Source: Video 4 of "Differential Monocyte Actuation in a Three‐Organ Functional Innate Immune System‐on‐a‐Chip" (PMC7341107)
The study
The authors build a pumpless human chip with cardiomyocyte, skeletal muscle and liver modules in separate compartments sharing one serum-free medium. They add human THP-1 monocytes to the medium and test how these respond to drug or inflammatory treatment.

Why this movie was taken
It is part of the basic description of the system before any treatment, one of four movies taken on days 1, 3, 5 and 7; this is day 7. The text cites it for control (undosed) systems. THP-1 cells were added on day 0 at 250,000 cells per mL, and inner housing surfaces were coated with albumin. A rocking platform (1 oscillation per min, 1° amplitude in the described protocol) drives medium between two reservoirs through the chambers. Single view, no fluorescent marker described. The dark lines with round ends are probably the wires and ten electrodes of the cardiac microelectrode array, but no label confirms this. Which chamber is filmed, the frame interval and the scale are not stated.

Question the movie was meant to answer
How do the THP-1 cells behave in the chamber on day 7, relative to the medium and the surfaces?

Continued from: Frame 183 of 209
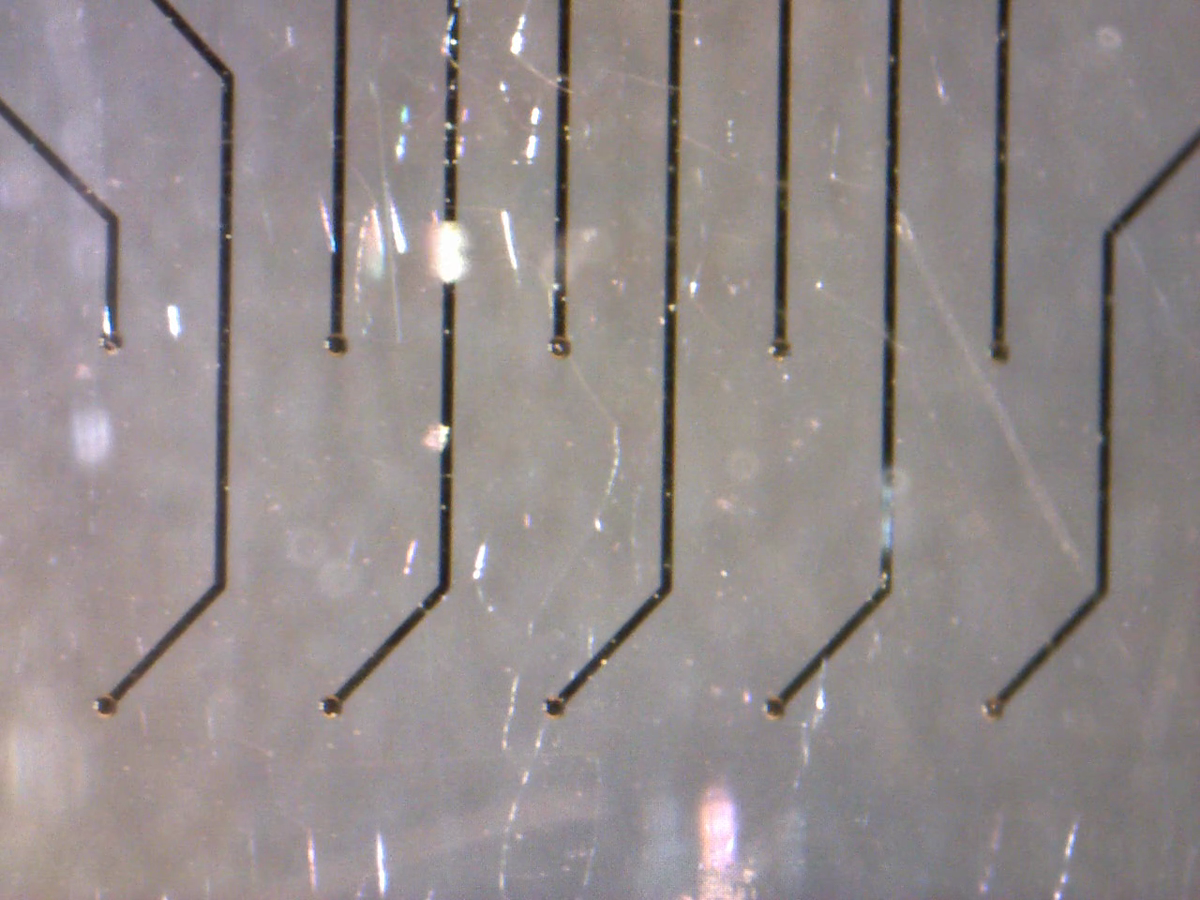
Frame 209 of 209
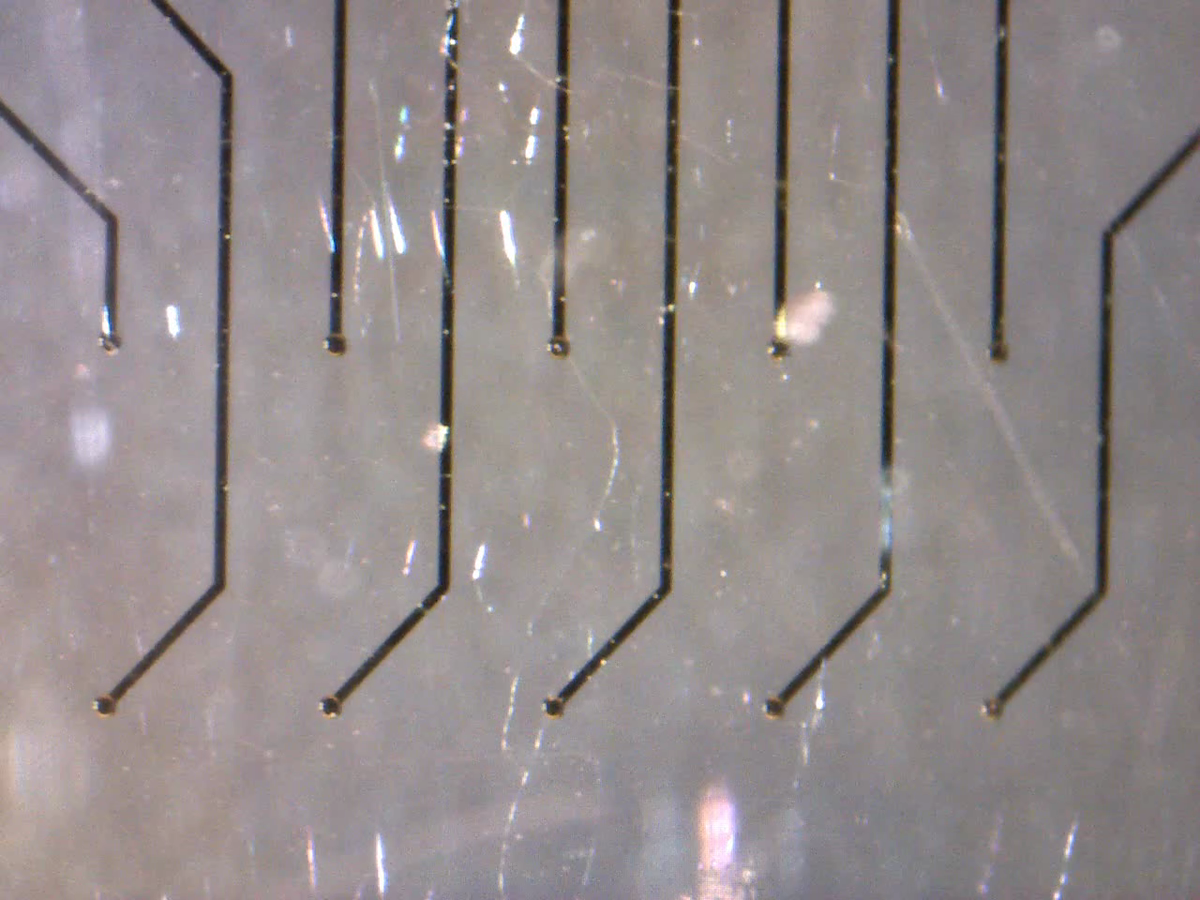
The flow is weakening but has not reversed: the large body is carried on from the fourth wire to just beyond the seventh, and it loses about a quarter of its pace on the way. The small specks slow as well, each one followed across both intervals by roughly a sixth to a third, and now typically cover four tenths of the wire spacing. A shared slowdown of large and small particles points to the medium and not to the body catching on something, and it fits a rocking stroke running down. The movie ends before any return flow.

The body stays in one piece and hides the wires it crosses. The faint double trailing it is probably camera lag, not a second clump. The speck lost from the third wire does not return, and the granular body still rests at its wire, so carried, dislodged and stationary material coexist on day 7. The drifting specks fit THP-1 monocytes still in circulation, and the larger body may be a loose clump of them or shed tissue. Without a marker, neither identity is proven, and the fixed specks cannot be divided into attached cells and surface marks.

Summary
The chip joins human heart, muscle and liver modules through one serum-free medium. Rocking moves this medium by gravity, so suspended THP-1 monocytes should travel with it, while the albumin coating limits attachment to the housing. The wires suggest that this is the heart chamber, but no cardiomyocyte layer is resolved. Times are frame numbers because the interval is unstated.

Small specks drift through the chamber during the whole movie, all in one direction. They start almost from rest at frame 1, speed up about fivefold to a peak around frames 105 to 131, and slow to about half of that by frame 209. They light up as they cross the dark wires, which is why they can look like flicker. As flow began, a granular body stepped onto a wire's edge by frame 21 and a smaller body shifted beside the outermost wire; both then stayed put. From frame 158 the medium also carried a much larger body past the wires, reaching the fourth at frame 183 and just beyond the seventh at frame 209, slowing with the specks. At about frame 177 it passed over a speck held at the third wire, which disappeared. No reversal, and no monocyte attaching or spreading, was seen.

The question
On day 7, many small particles still move with the medium and do not stick while in view. Thirty-nine could be followed individually (frames 1 to 209), singly and at speeds that rise and fall together. This is the behaviour expected of non-adherent THP-1 cells in circulation, and those are the most likely identity, but without a marker debris is not excluded. Other specks stay fixed through the strongest flow (frames 105 to 131); they could be attached cells, cells sheltered near the floor or surface marks, so the fraction that floats cannot be given. The day 1 movie of the same series shows far more moving specks, but zoom, lighting and field differ, so a loss of circulating cells is only a possibility.

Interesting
First, the specks and the large body share a rise or fall in speed (frames 1 to 209), like one stroke of gravity-driven flow. Monocytes in this chip would then meet the heart tissue in pulses, with near-standstill between them when contact is easiest. The speed curve is measured; its link to the rocker is a guess. Timed recording over several cycles with tracer beads would test it.

Second, weak flow moved the granular body onto a wire, yet several-fold stronger flow did not move it again, while the passing large body removed a speck from another wire (frames 174 to 179). Holding strength therefore probably differs between particles, or contact removes what flow alone cannot. The events are clear and the causes are not. Stepwise flow increases, with and without albumin on the array surface, would separate resting, tethering and adhesion.

Third, the medium carries a body far larger than the specks and several times faster (frames 158 to 209). THP-1 cells may be clumping, or a tissue module may be shedding. I am confident that it moves, but not of what it is. Pre-labelled THP-1 cells, or staining collected bodies for CD45 against cardiac troponin, would tell.

